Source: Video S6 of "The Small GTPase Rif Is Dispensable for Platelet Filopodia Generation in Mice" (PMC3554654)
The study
The authors made a constitutive knockout mouse lacking the small GTPase Rif (gene RhoF) and use its platelets to test what Rif does in platelet shape change, adhesion and other platelet functions.

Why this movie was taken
It is one of a set of live recordings of wild-type and RhoF−/− platelets on three coated surfaces. This one shows washed RhoF−/− mouse platelets added to a plastic chamber slide coated with von Willebrand factor (VWF), in the presence of botrocetin, a snake venom protein; the wild-type counterpart is Video S5. Single panel, live differential interference contrast (DIC), in grey; no fluorescent marker. Platelets were added to wells of Tyrode's-HEPES buffer at 37°C to a final 3×10^7 cells/ml. Stated acquisition is 1 frame/s for 20 min, but the file has 600 frames. No clock or scale bar is visible in the first and last frames.

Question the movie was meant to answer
How do platelets lacking Rif behave, and what shapes do they take, over time on a VWF-coated surface?

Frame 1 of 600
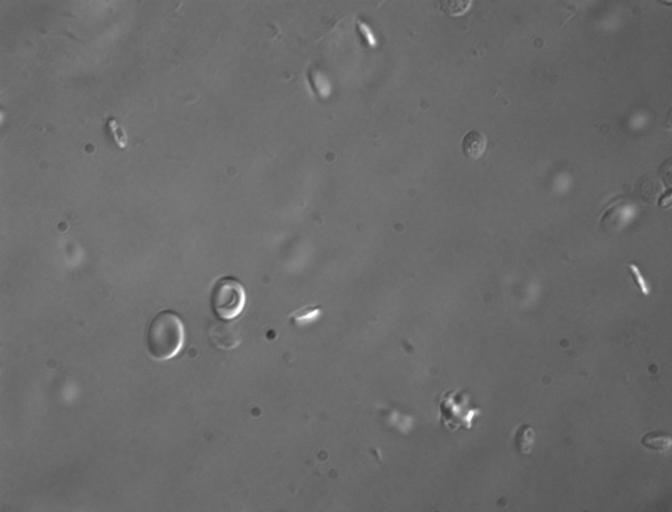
Platelets are small anucleate discs, held flat by a marginal microtubule coil and an actin-spectrin skeleton. Here they are meeting immobilised VWF. Botrocetin binds the VWF A1 domain and lets it engage platelet GPIb without the shear normally needed. GPIb then signals through Src-family kinases and can activate integrin αIIbβ3. In other work, platelets on VWF alone mostly extend filopodia and make few broad lamellipodia. Rif drives filopodia in other cell types, partly through the formin mDia2, so these RhoF−/− platelets test whether that surface response needs Rif.

At this moment most platelets still look resting and are just arriving. Several are seen edge-on as thin, straight rods, and others face-on or tilted as smooth-edged ovals with a faintly granular interior, as expected of intact discs. No clear filopodia or spread margins are visible on them. Blurred cells lie out of focus, probably still settling through the buffer, and one frame cannot show which of the sharp ones are attached. The two larger, smooth cells, one with a central dimple, are probably red cells carried over from the preparation. One irregular, knobbly body may be a small platelet clump or an already activated cell.

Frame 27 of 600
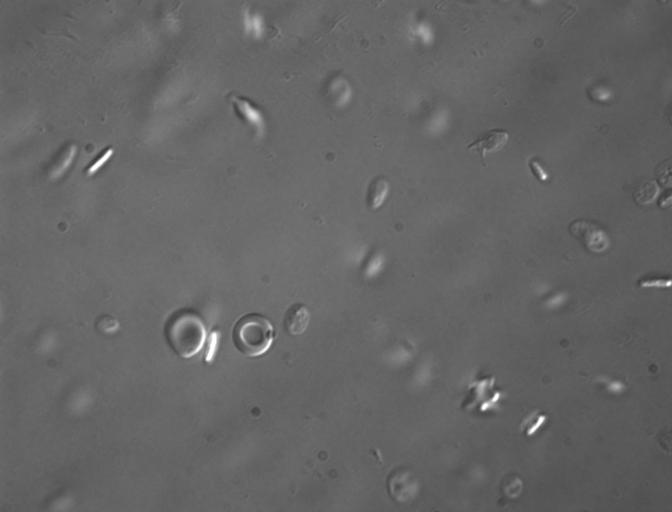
At least one RhoF−/− platelet has now started to change shape on VWF. The granular oval that held its place from the start has become elongated, with two or three thin projections running from one end, which became clear only late in the interval. If these are filopodia, GPIb engagement can still drive bundled actin outgrowth without Rif, perhaps through other Rho GTPases or formins. They point back toward where the cell first sat as its body shifted away, so some could instead be membrane tethers pulled from GPIb-VWF contacts.

Most other platelets still behave as unactivated, loosely held or free discs. Individual cells turn between smooth ovals and rigid rods without gaining projections, so those rods are orientation, not shape change. A pair near the margin stays put and is probably attached, but remains rounded. The knobbly body drifts and rotates, so it is not firmly anchored. The large cells turn face-on to show a central dimple, supporting their identity as red cells.

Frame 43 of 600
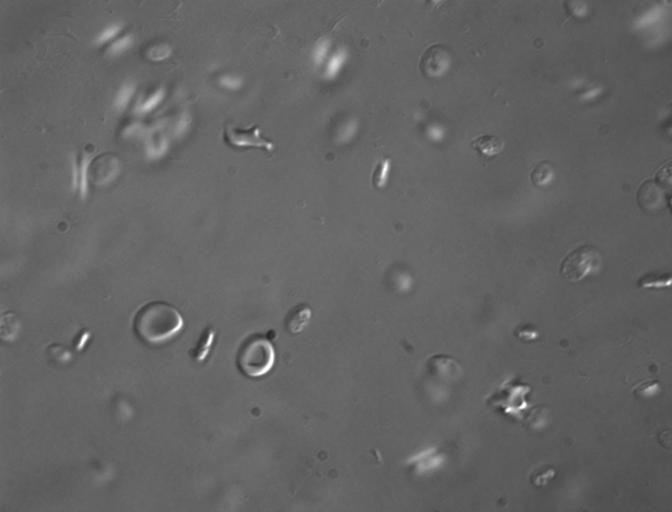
The RhoF−/− platelets are making contact with VWF, but the one clear shape change has not progressed to spreading. The granular platelet that had put out projections kept them briefly, then became compact again close to the same spot, with no distinct projections now. Its filopodia may have retracted, or membrane tethers may have shortened as the body moved back; turning of the cell could also hide them. GPIb-VWF bonds are reversible, so weak early adhesion would allow this.

The granular oval beside the red cells barely moves while those cells drift, so it is probably attached, yet it shows no lamellipodial margin. The rod between them becomes mottled and gains a small lateral bump, possibly early activation.

An elongated body, blurred before, now shows stubby, knobbly arms but still moves and turns; whether it is an activated platelet is uncertain. A loose, out-of-focus cluster of cells has also appeared, possibly platelets agglutinated through botrocetin-VWF, or a clump already present in the suspension.

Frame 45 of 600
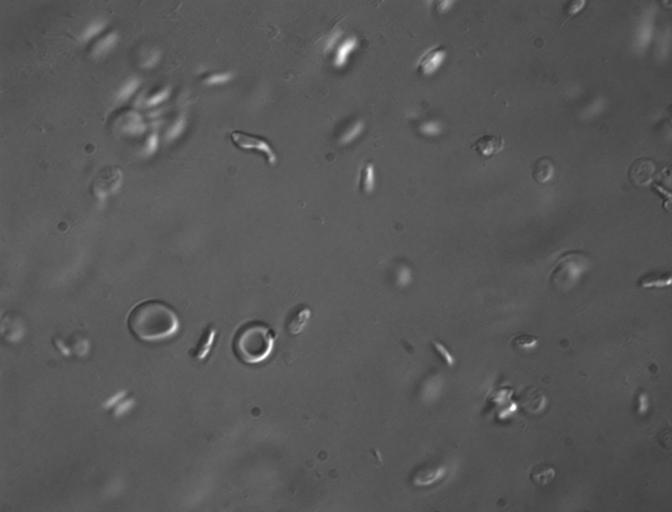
The RhoF−/− platelets make no lasting shape change over this brief interval; the clearest difference is between cells held by the surface and cells still free. The elongated body loses its stubby side arm and becomes a smooth, bent form with one tapered end. So quick a change in a cell that is also turning is most simply the arm rotating out of view, although retraction is possible. It should not yet be counted as a filopodium-forming platelet.

A nearby platelet flips from rod to granular oval and back to rod, as a rigid, intact disc tumbling in buffer would. By contrast, the oval and mottled rod beside the drifting red cells keep both position and orientation, as does the granular platelet that earlier had projections. These are probably held by GPIb-VWF bonds, but none shows a new filopodium or lamellipodial margin.

The loose cluster stays together while its members shift and tilt, which favours real but flexible cell-cell attachment over chance overlap.

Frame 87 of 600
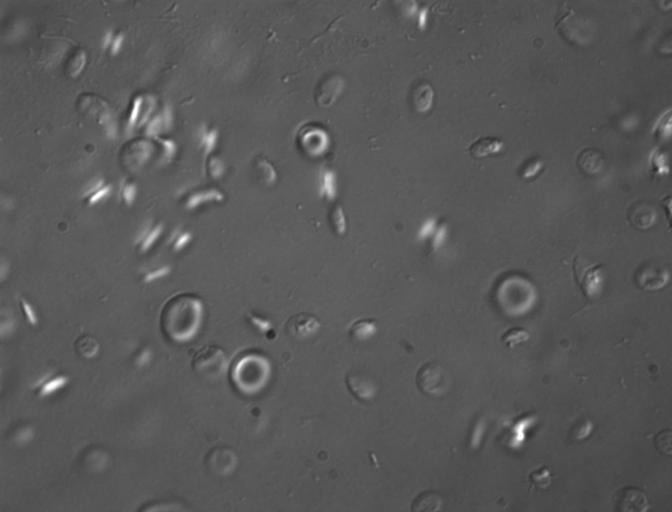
More RhoF−/− platelets are settling onto the VWF, and one held disc now gives clear evidence of a thin process without spreading. The granular platelet beside the red cells turns face-on in place near frame 57, then carries one fine, straight lateral process for about a dozen frames while its rim stays smooth; the process is gone by the end. Because the cell is face-on, this is not a tilted edge. It may be a filopodium, meaning Rif is not strictly required, or a membrane tether pulled from GPIb-VWF bonds; DIC cannot show whether it contains actin. On the far side of the field, overlapping discs tip as the interval closes, and the long curved line beside them is the rim of one disc rather than a new extension. The platelet that first had projections still holds its place, intermittently knobbly, with no lamellipodial margin.

The mottled rod between the red cells has swung into a broad, granular face, so its earlier "bump" was probably the tilt of a disc, not activation. The free elongated body showed several knobs, then a fork, then a smooth bend. Their return favours real arms hidden by turning, perhaps an already activated platelet, a proplatelet-like fragment or a small aggregate.

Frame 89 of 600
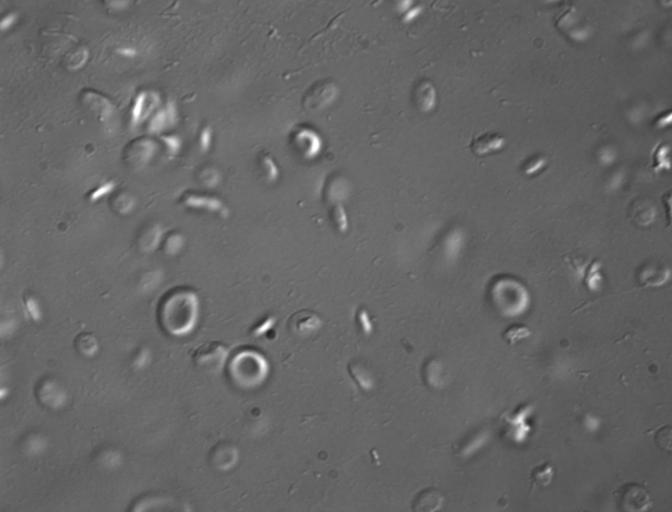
The RhoF−/− platelets remain split between free discs and a few cells held on VWF, and none spreads. The overlapping discs on the far side of the field are tipping up from their face-on view: the long curved line of one rim gives way to short, straight edges fanned out from a shared spot. That is how two or three intact discs look as they swing on edge while anchored close together, so these edges should not be counted as filopodia or tethers. It does show that a platelet held by GPIb-VWF bonds can still pivot freely on a small contact.

The granular platelet beside the red cells keeps its face-on oval and smooth rim, so it is probably attached but has not formed a lamellipodium. Nearby rods turn into smooth, blurred ovals, as intact discs do when they tumble free of the surface. The bent body stays elongated while one end becomes knobbed, consistent with a persistent arm coming into view.

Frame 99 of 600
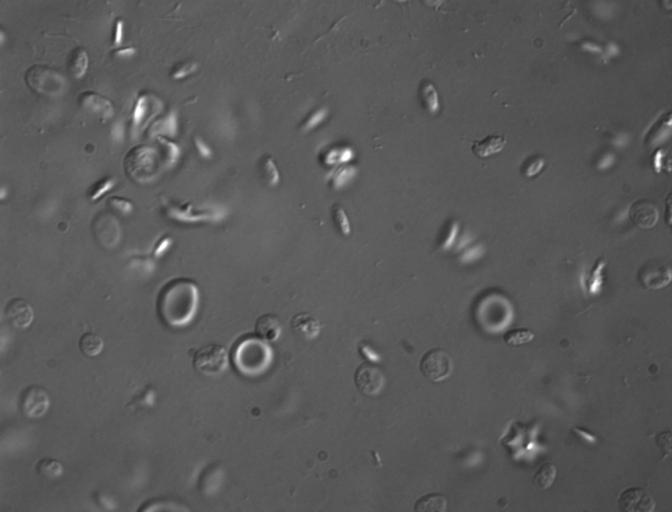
More RhoF−/− platelets are reaching the VWF as intact discs, and the most obviously armed bodies are not ones the surface has activated. Several granular, round platelets have come into focus face-on, two of them close together near the middle of the field and holding place over most of the interval. They are probably settled or weakly tethered by GPIb-VWF bonds, but their edges are smooth, with no lamellipodium.

The star with several pointed arms near the lower edge is the same knobbly, refractile body that was present from the first frame, now seen from another side. It has been drifting and tumbling rather than holding a place, and is wider than a neighbouring disc. A pre-activated platelet, a small aggregate or a spiky red cell are all possible, so it says little about whether Rif is needed on VWF.

The free bent body keeps showing forked arms as it turns, strengthening the case that they are real rather than newly made. The overlapping discs on the far side stand on edge as a V, then one swings away, leaving a compact bright body with at most a few short points.

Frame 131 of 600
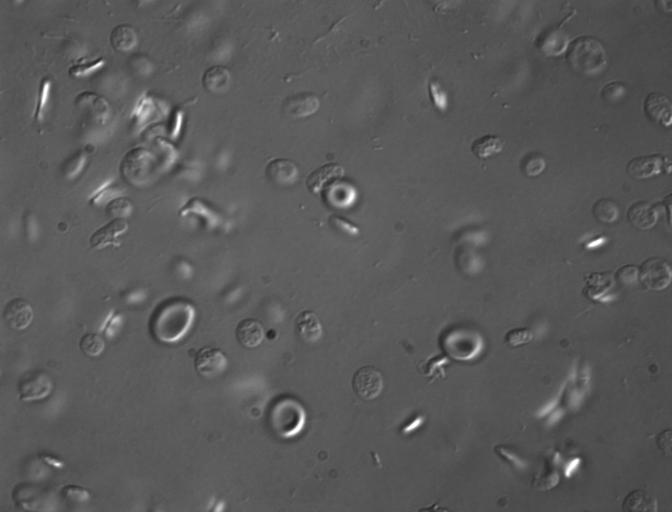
A RhoF−/− platelet now makes the clearest disc-to-armed transition so far, good evidence that Rif is not needed for a platelet to send out filopodium-like processes on VWF. One of the two granular discs near the middle of the field stays round and anchored for the first half of the interval. Near frame 116 a small point appears on its rim while the face is still open, then several short, branched-looking arms grow from that margin as the cell tips on edge. It finishes at the same spot narrow and armed. The narrowing can be tilt, but the arms began before it, so GPIb signalling to actin is the likely driver, though membrane tethers may contribute. A larger granular disc beside a small, dimpled red cell also shows fine, hair-like spikes around its open face before it too turns on edge.

The first disc's companion remains smooth, so activation is asynchronous. A platelet below the upper-left cluster also turns from smooth oval to mottled and elongated, with fine processes at one end, only late on. More discs hold their places, but none forms a lamellipodium. The bent body keeps its arms as it turns, and the drifting star passes among neighbouring cells without settling.

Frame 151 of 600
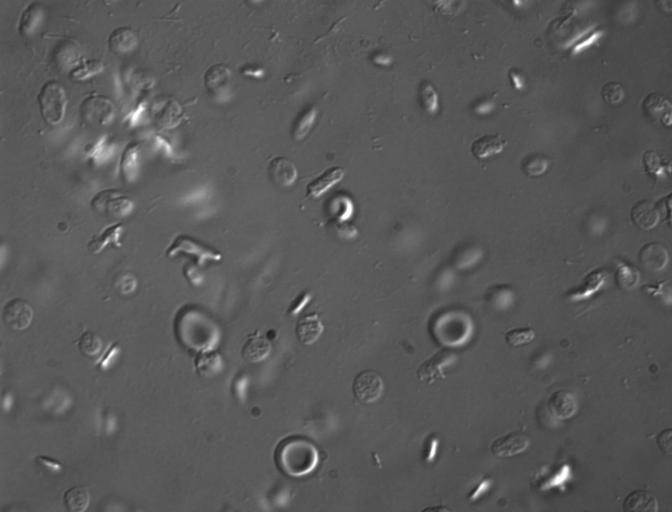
More RhoF−/− platelets now grow short, fine processes from one part of the rim while the rest of the disc stays intact, further evidence that Rif is not needed for filopodium-like protrusions on VWF. The disc next to the small dark particle was smooth and round; it swung edge-on without leaving its spot, then returned face-on with fine spikes along one margin. Local GPIb signalling probably drives actin outgrowth there, though stretched membrane tethers remain possible.

The platelet beside the dimpled red cell keeps short knobs at one end, and the one below the upper-left cluster keeps its branched arms, so these processes are no longer just passing views. The mid-field disc that armed in the last interval keeps its arms at the same margin while its body varies from narrow to broader and mottled, so the arms are stable but its change in width is largely tilt. Its companion remains smooth. In the last few frames the upper-left cluster suddenly rolls over and its discs re-sort, as cells joined to each other but only loosely to the surface would. No cell forms a lamellipodium.

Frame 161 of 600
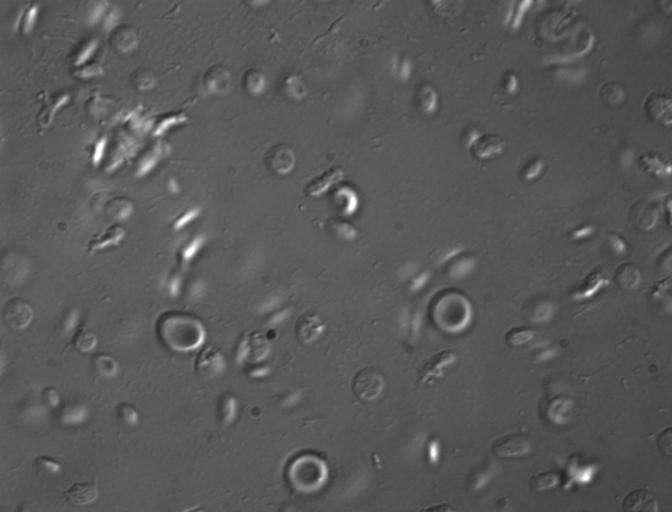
Another RhoF−/− platelet appears to activate where it is held, adding to the evidence that Rif is not required for filopodium-like processes on VWF. The large oval at the outer side of the upper-left cluster first narrows at one end, then becomes a bent, knobbed body with fine processes. Some narrowing is tilt, but the new irregular outline persists as it turns, so GPIb-driven actin remodelling is likely; stretched tethers could contribute. A disc near the lower margin also gains a fine process on its rim. The branched-arm platelet below the cluster keeps its rough outline, while the face-on disc near mid-field stays smooth, so activation remains uneven.

The cluster draws closer together early on and then holds as its members tilt, consistent with VWF-botrocetin bridging between platelets, perhaps with αIIbβ3 helping. The free bent body leaves focus, and rod-like discs tumble through its place, so its disappearance is not a shape change. No platelet forms a lamellipodium.

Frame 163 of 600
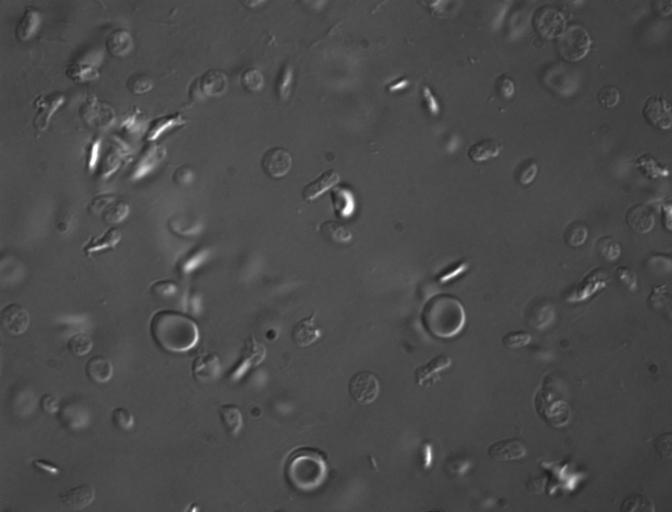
The RhoF−/− platelets do not measurably change shape over these three frames, but armed cells keep their arms while unattached discs tumble freely. The branched-arm platelet below the upper-left cluster and the knobbed one at the cluster's outer side hold their places and rough outlines, so these are stable protrusions on anchored cells, probably actin-supported, though tethers are not excluded. The granular disc to the far side of the small dark particle shows sharper fine spikes on its rim, and the star near the lower margin regains pointed arms. The focal plane has shifted off the surface, so both probably came into view rather than grew.

Near the red cells, rods become ovals and blurred discs become sharp rods from one frame to the next, without gaining projections, so these platelets are still intact and not captured. One rod swings across the disc on the near side of the dark particle and hides part of it; that disc's elongated look is overlap, not activation. No lamellipodium appears.

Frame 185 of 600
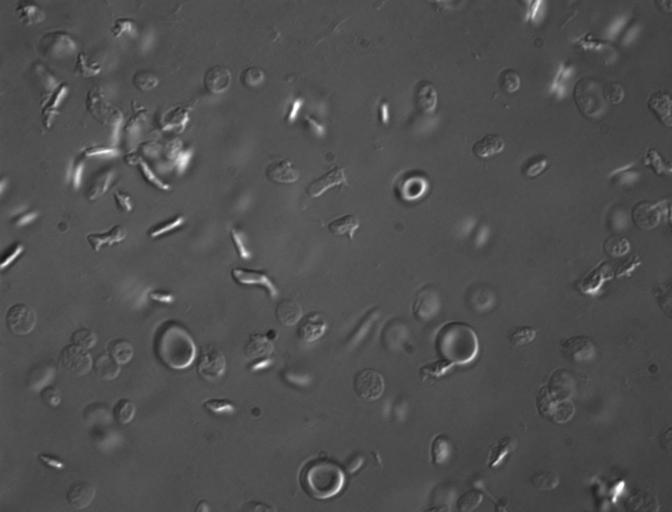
More RhoF−/− platelets now show armed shapes on VWF, strengthening the case that Rif is not required for filopodium-like outgrowth. Just below the upper-left cluster, two overlapping granular discs hold for about two thirds of the interval. Then, within a few frames, a rod-like, edge-on cell separates from that spot and moves off, and what stays is a spiky oval that ends as a much smaller, knobbly body. The loss of size is therefore probably one disc leaving and the other tilting; the spikes on the one left behind could come from GPIb-driven actin remodelling.

Near mid-field, the rod-like platelet with hairs at one end gains a splayed, spiky second end and the oval below it a tapering process, while the formerly smooth face-on disc becomes mottled and uneven, partly through tilt. The branched-arm cell keeps its arms at both ends, but the spikes beside the dark particle become indistinct, so those are partly view-dependent.

The cluster's core tightens, with rod-like cells held around it, probably by VWF-botrocetin bridges. The star drifts on, so it is not anchored. No lamellipodium forms.

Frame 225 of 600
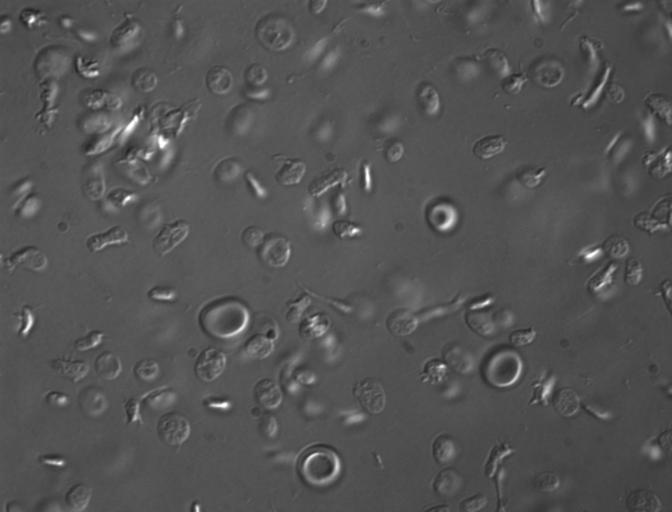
RhoF−/− platelets are now being caught on VWF and arming soon afterwards, strong evidence that Rif is dispensable for filopodium-like outgrowth. Below the upper-left cluster, a smooth rod turns into a face-on oval early on, stays put, then grows fine processes along one edge that persist as it tilts. The granular disc beyond the cluster, toward mid-field, also gains hair-like processes by mid-interval and keeps them. GPIb signalling to actin is the likely driver, though tethers may contribute.

Other long forms arrive ready-made. A thin thread with a spindle-shaped swelling sinks into focus from the buffer near frames 210-217 and settles against a held rod-like cell. A free strand several platelet widths long drifts in near one red cell and comes to rest across a disc and its neighbours. Neither grew on this surface; in other work preplatelets in blood look like proplatelet shafts or barbells [PMC7614665], which would fit.

The small knobbly body under the cluster stays compact through several views, so tilt alone explains it poorly. The branched-arm cell smooths toward a dumbbell, suggesting partial retraction or turning. Red cells drift past while these platelets hold, confirming anchorage. Smooth discs remain, and none forms a clear lamellipodium.

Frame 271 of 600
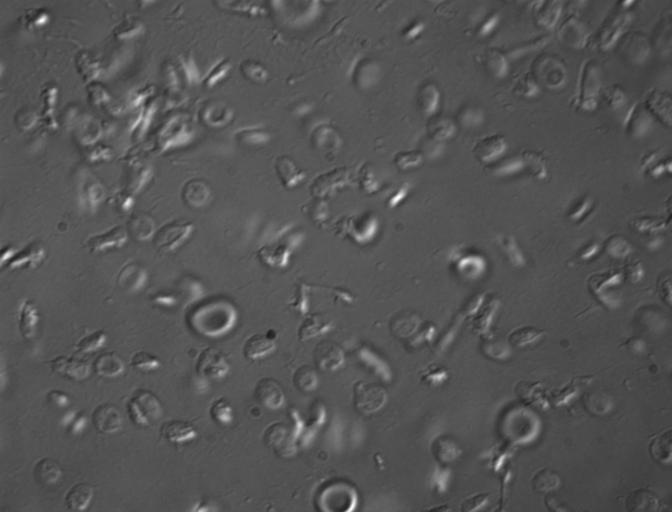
RhoF−/− platelets keep arming where VWF holds them, and one transition is now clear in stages. The broad granular disc between the upper-left cluster and the dark particle stays face-on at first, gains a small point on its rim by mid-interval, then a notch and further points, and ends as a compact-looking body with short arms at nearly the same spot. Tilt can account for the late narrowing, but the point came while the face was still open, which favours GPIb signalling to actin without Rif.

Processes already present persist. The small spiky platelet near mid-field stays compact, and the thread with its spindle-shaped swelling stays where it landed, its base touching the top of the rod-like cell. Having arrived already drawn out, it is more like a proplatelet-type form than a product of this surface.

The strand swings off the disc it lay across and pivots about the platelets at its far end, so the disc contact was overlap and its real attachment is at that end.

Around the mid-field armed platelets more cells gather in a loose arc, possibly through VWF bridging. The broad face-on disc beyond the spiky cell stays granular with a slightly uneven rim, but neither it nor any other platelet clearly forms a lamellipodium.

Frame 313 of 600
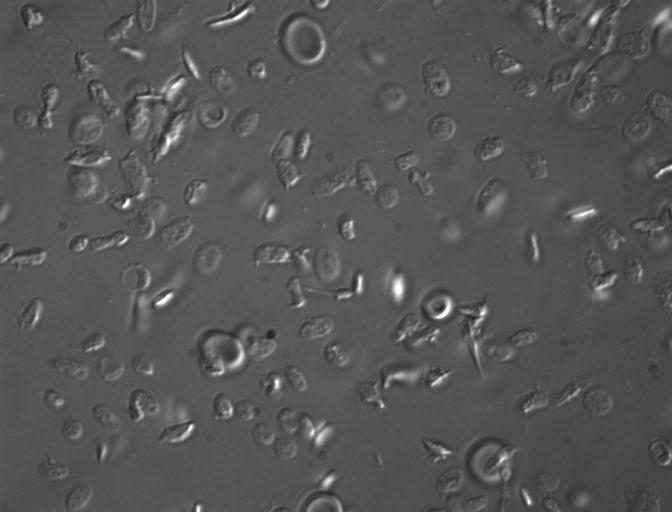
RhoF−/− platelets continue to arm while anchored. The broad, granular face-on disc beyond the spiky mid-field cell held its shape for nearly half the interval, then near frames 289-291 quickly became a smaller, ragged body with several arms, one of them long and knob-ended. It keeps that form at the same spot to the end. The free, bent body touched it just as it changed and stays beside it, so the disc may simply have been tipped on edge. The arms are better evidence for Rif-independent outgrowth than the lost width, and contact or released ADP could have helped.

The strand attached by one end to the centre-right platelets swings right round near frames 290-293 and now hangs beside them as a long, pointed arm. That arm was captured, not grown. The thread with the spindle-shaped swelling keeps its length, and a gap opens between its base and the rod-like cell as that cell tilts, so it is a separate tailed body lying on the surface rather than a process of its neighbour.

The compact armed body between the upper-left cluster and dark particle shows a broad, mottled side again, with short projections, so its arms last while its width depends on tilt. Smooth discs remain, and no clear lamellipodium forms.

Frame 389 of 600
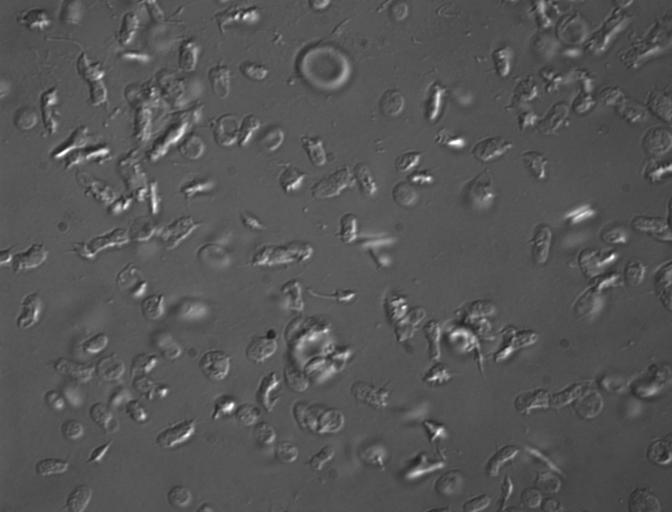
RhoF−/− platelets are increasingly joining neighbours while keeping their processes, so VWF-botrocetin is probably bridging cells as well as holding them to the surface. The broad granular platelet above the thread with the swelling meets its small armed neighbour early on. The two then stay together as one elongated, mottled body, which fits platelet-platelet adhesion through GPIb-VWF, perhaps aided by αIIbβ3, or close overlap, rather than one cell spreading. Toward the upper right, more knobbly platelets collect in a loose arc.

The compact spiky cell keeps its arms after the bent body leaves, so that contact was not lasting. The ragged cell on the bent body's other side opens into a broader, mottled oval once it is free, with fine spikes at one end: the arms are real, while much of its narrowing was tilt. The thread with the swelling remains the same length. Beside the upper-left cluster, an oval disc turns on edge next to the curved rim of another platelet; together they look like a bent thread, but no new process forms there.

A red cell drifts in among held platelets and overlaps them; trapping is unproven. No clear lamellipodium forms.

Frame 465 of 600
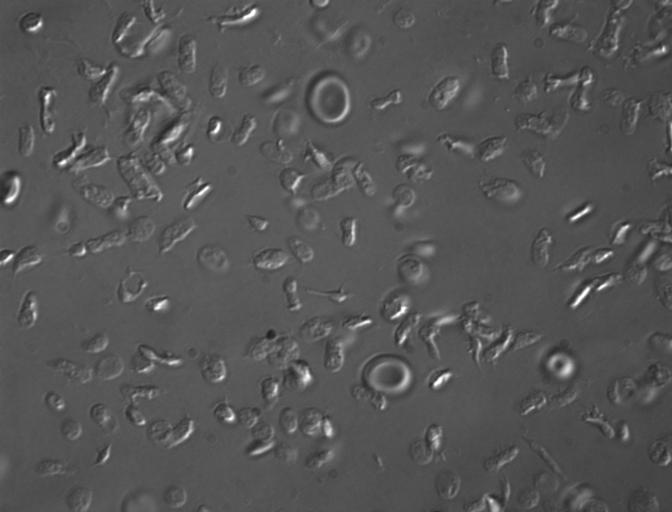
RhoF−/− platelets stay held in small groups and keep their processes, showing that VWF-botrocetin contacts outlast passing collisions. The red cell among the armed platelets at centre-right slips out early and drifts away, so it was not trapped. The platelets it leaves remain as an irregular group, probably bridged through GPIb-VWF; the group's long pointed arm is the strand that attached there, while the shorter spikes belong to the platelets. A larger red cell later sweeps over the platelet with spikes at one end; that platelet is still there afterwards, now looking two-lobed, which supports firm anchorage.

The elongated body I read as two adhering platelets gradually resolves into separate ovals lying side by side, so that contact was loose or partly overlap.

The tailed body with the spindle-shaped swelling keeps its length, as a cytoskeleton-supported process might. The compact spiky cell looks smoother and narrower at times, from tilt or partial retraction. Below the upper-left cluster, one platelet repeatedly shows a thin ring with a small spike. This could be local flattening or a curled body, but is not a clear lamellipodium. Without Rif, the platelets still give a filopodium-like, poorly spread response.

